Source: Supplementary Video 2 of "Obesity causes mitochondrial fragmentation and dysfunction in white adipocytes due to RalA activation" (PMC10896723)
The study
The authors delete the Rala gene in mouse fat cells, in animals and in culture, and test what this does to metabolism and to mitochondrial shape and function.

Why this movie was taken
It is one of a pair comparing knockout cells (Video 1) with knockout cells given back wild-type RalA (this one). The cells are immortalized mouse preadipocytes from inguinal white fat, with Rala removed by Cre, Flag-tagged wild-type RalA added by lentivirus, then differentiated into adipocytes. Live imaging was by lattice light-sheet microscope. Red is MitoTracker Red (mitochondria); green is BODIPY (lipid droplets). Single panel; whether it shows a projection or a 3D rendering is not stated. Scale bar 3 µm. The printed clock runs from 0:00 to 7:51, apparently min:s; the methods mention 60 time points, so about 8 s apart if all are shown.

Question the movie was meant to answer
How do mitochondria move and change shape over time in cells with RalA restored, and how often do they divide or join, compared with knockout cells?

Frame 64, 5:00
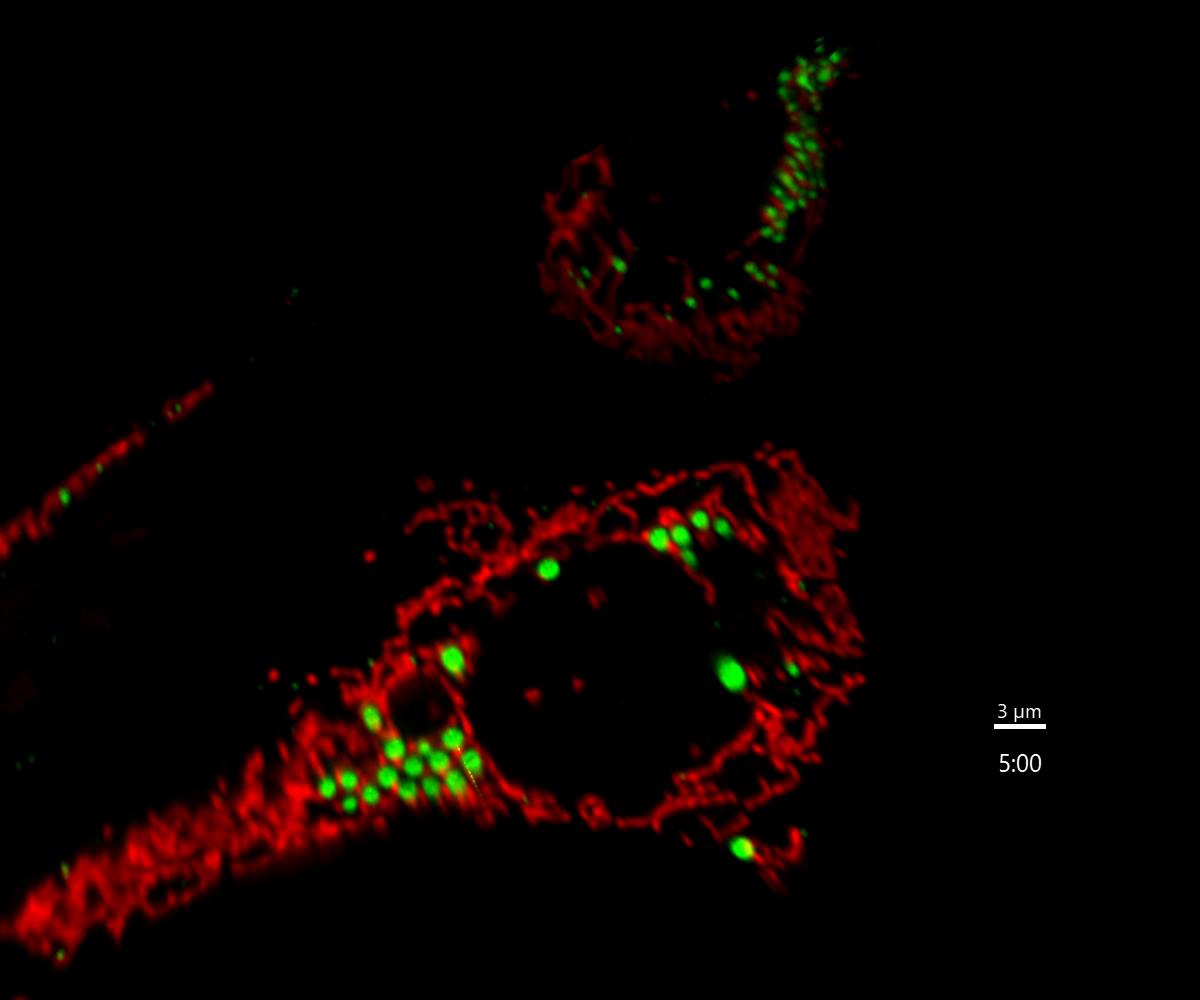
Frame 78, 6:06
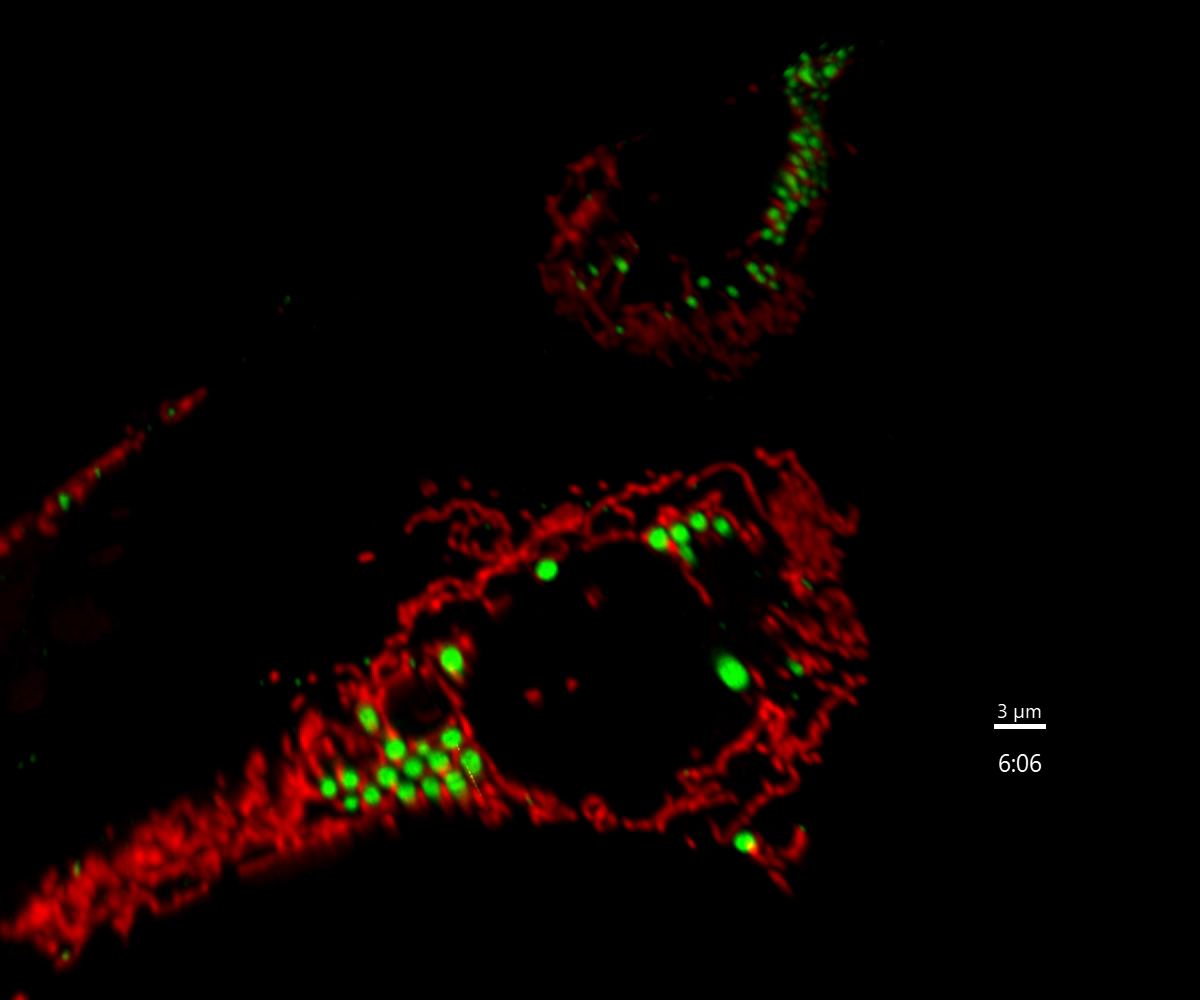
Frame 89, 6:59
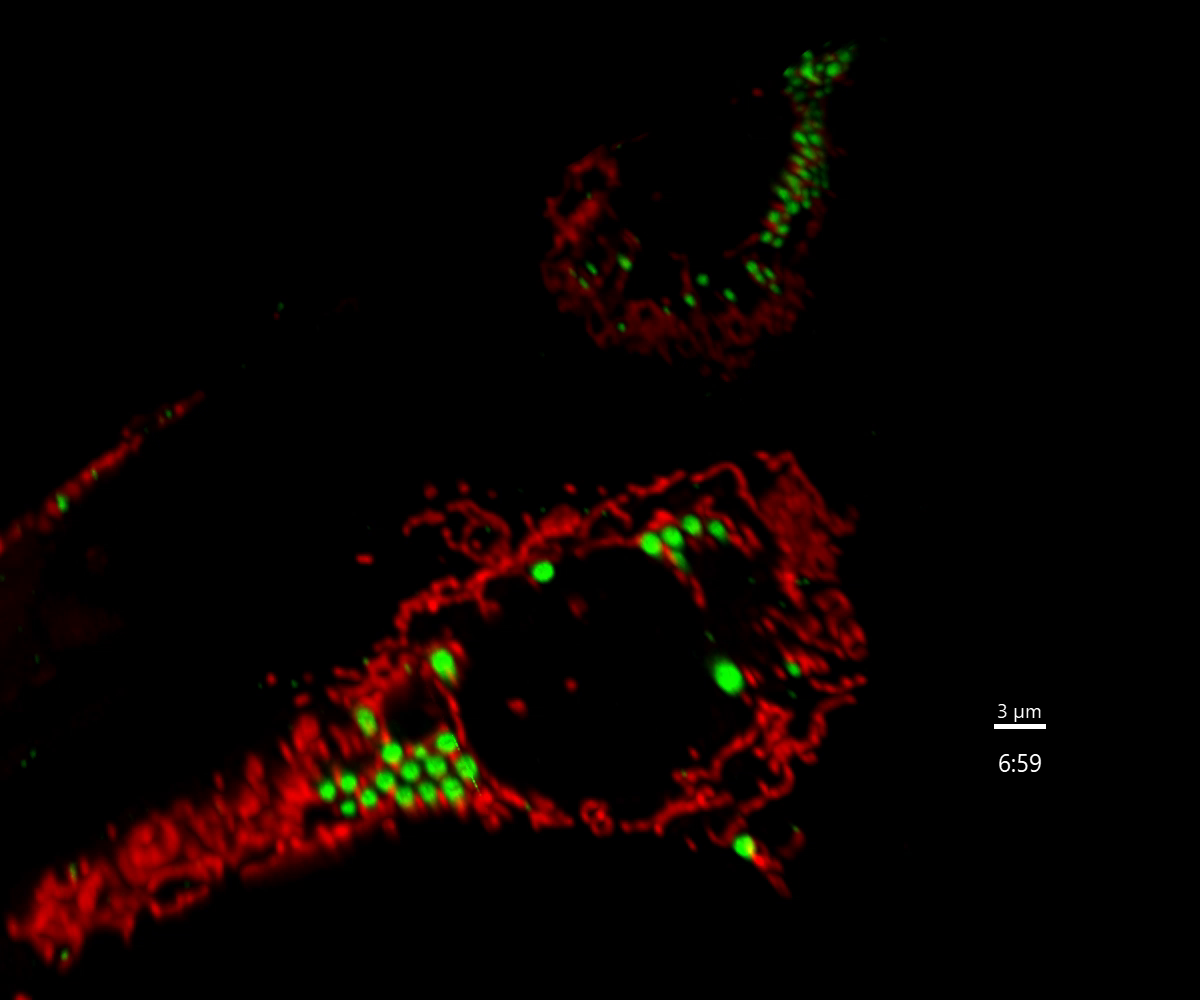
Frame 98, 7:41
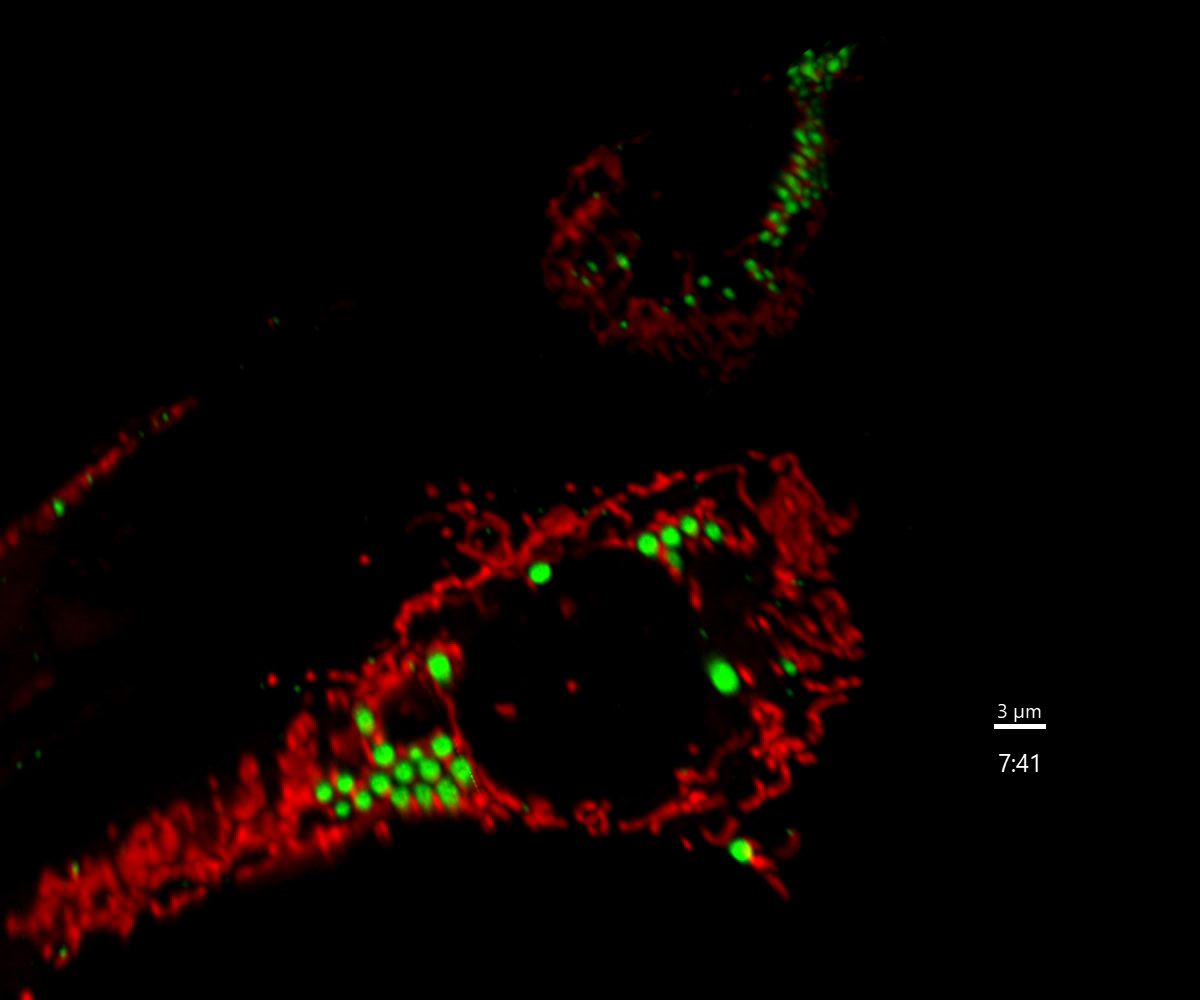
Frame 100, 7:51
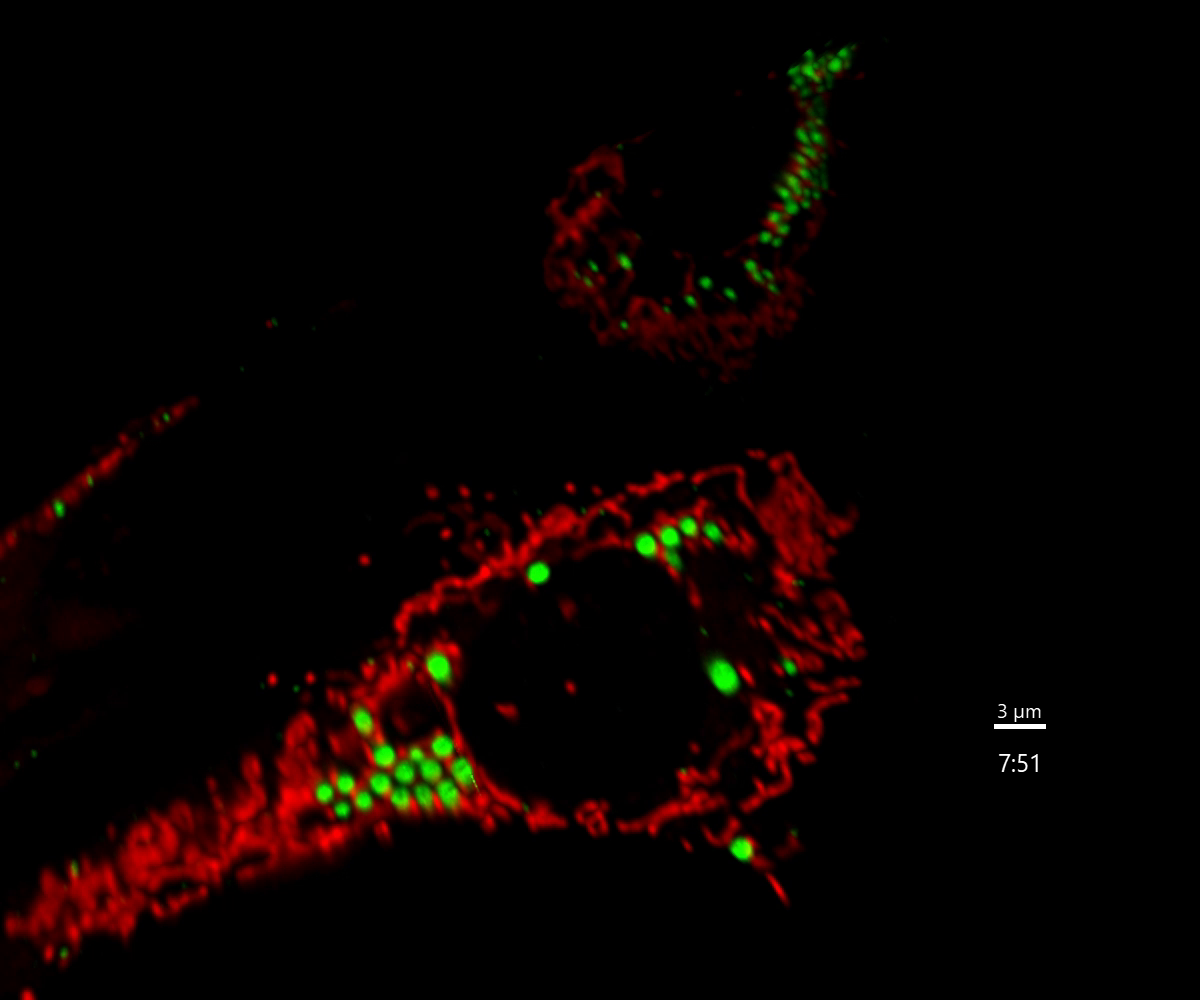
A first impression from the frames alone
Graded displacement toward the process: a rolling nucleus or sheared cytoplasm?. Seen: late in the movie two mitochondria within the nuclear outline move toward the process, several border droplets move the same way by roughly half as much, and the third mitochondrion barely moves. The notes call this displacement of one layer. Inference: the three step sizes suggest a gradient with depth, as expected if the nucleus rolls or the cytoplasm is sheared, with one face moving, the equator moving less and the opposite face nearly still. The depths of the three mitochondria are unknown, so independent motor transport remains possible.

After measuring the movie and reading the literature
A fat cell's parts shift by different amounts
In one fat cell, two mitochondria about 7 µm apart within the outline of the nucleus jump together by about 1.5 µm while the nuclear border and nearby fat droplets move a third as far and a third mitochondrion stays put, suggesting, without proof, that different heights in the cell move by different amounts.

The test that would settle this, the depth of each object, cannot be run on a flattened movie. What follows is one cell, three mitochondria, twelve droplets and two events.

Only 45 of the 100 frames are distinct, so the late jump is three real steps, 28 s. Two mitochondria inside the nuclear outline, about 7 µm apart, move 28.7 and 24.4 px toward the process; the third moves -2.5 px. All 12 droplets fall in between, and the nuclear edges move about as the droplets do. The neighbouring upper cell and the cell's own thin lamella stay still, so the stage did not move. The first reader's pattern is real, except that the droplets moved about a third as far as the pair, not half.

The two mitochondria are unlikely to be moving independently. Their steps correlate at 0.92, against at most 0.28 for time-shifted tracks, and still at 0.78 outside both events. An earlier, smaller event shows the same order and then reverses, with 12 of 12 droplets in between both ways. In the 28 steps outside both events, border motion is about a third of the pair plus a third of the still mitochondrion, explaining 75% of it. A middle layer between two faces would behave so.

Several measurements go against a clean gradient. The border lags the midpoint in the jump and in both halves of the earlier event; within the jump the still mitochondrion's contribution is undetermined. In the knockout movie, groups within the nuclear outline decouple from each other or the border in 2 of 2 cells, but the border is intermediate in neither. A left-hand strip also moved in the jump. I therefore prefer a depth-graded displacement at about 75%, with shear over a held base somewhat ahead of rolling. Depth and cause are untested. Since decoupling also occurs in two knockout cells, RalA is not required for that part.

The paper plots only fission and fusion from these videos (Extended Data Fig. 7h,i), and no passage I read describes nuclear motion. It analyses 'high motility' mitochondria; passively carried ones could be among them, but I did not test that.

The nearest paper opened describes dorsal actin carrying nuclei over immobile ventral fibres. What is left is a stepwise, partly reversible organelle-level example in a single adipocyte: a new case of a known kind.

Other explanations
Separate layer sliding without a true gradient, such as a cortex or sheet carrying M1 and M3 over a nucleus that translates less: about 15%. For: knockout inner layers slide while borders do not follow, 2 of 2 cells; border fraction varies from 0.22 to 0.37. Against: M2 and the pair both predict border motion in the quiet steps.
Independent motor transport of M1 and M3: about 5%. For: about 0.06 µm/s is within organelle speeds (established knowledge). Against: r 0.92, near-fixed separation, simultaneous droplets and nuclear edges, earlier event with reversal. M1 and M3 hauled along one shared track is not excluded.
External push or medium flow as the cause: about 5%, not exclusive of shear. For: the left strip moved 6.8 px in the jump. Against: upper cell still, strip opposite in the earlier return.
Stage drift, splice, view change or scan lag: under 2%. Upper cell and lamella still, offset persists.
In-plane nuclear rotation: under 3%. M1 and M3 and both nuclear edges move the same way.

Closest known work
Nearest: PMC9120458 (opened at passages). It states that moving dorsal actin cables bound to the nucleus carry it rearward while ventral stress fibres stay immobile. Same: nucleus moved from one face, other side still. Differs: wound-edge cells, actin and ER imaged. Left as new here: a stepwise, partly reversible graded motion of mitochondria, droplets and nuclear border in an adipocyte, one cell.
PMC8043254 (opened at passages): same dorsal cable and LINC system; differs likewise.
PMC12387757 (opened at passages): in Caco-2 cells nucleus and cytoplasm circulate while dorsal actin moves and ventral fibres are almost immobile. Same: motion that varies with height. Differs: steady rotation about the vertical axis, about 50 degrees per hour.
PMC10184899 (MitoTNT, opened at passages): the tracker; treats cell movement as minimal over 5-minute movies.
PMC3972233 (abstract only): oscillatory nuclear movement in glioma cells.
Ten keyword searches found no adipocyte case; that is weak evidence of absence.

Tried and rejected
Stage drift tested with the upper cell and lamella, rejected. Independent transport tested with shifted-track nulls, rejected as unlikely. In-plane rotation rejected. A test of the gradient outside both events passed (R2 0.75), but the test inside the jump has only 5 steps and does not constrain M2. The border-at-midpoint prediction of a rigid roll was not met. Most droplets fit individually (11 of 12 with two positive coefficients, R2 0.35-0.81 before frame 83); the detached lower droplet did not (R2 0.13). Nuclear void segmentation leaked in several frames, replaced by edge profiles. A first edge script printed nothing, rerun. Block matching from frame 1 to 80 was unreliable and unused. Knockout landmark c2_m1 drifted along the border with weak matches and was excluded. Depth could not be recovered.

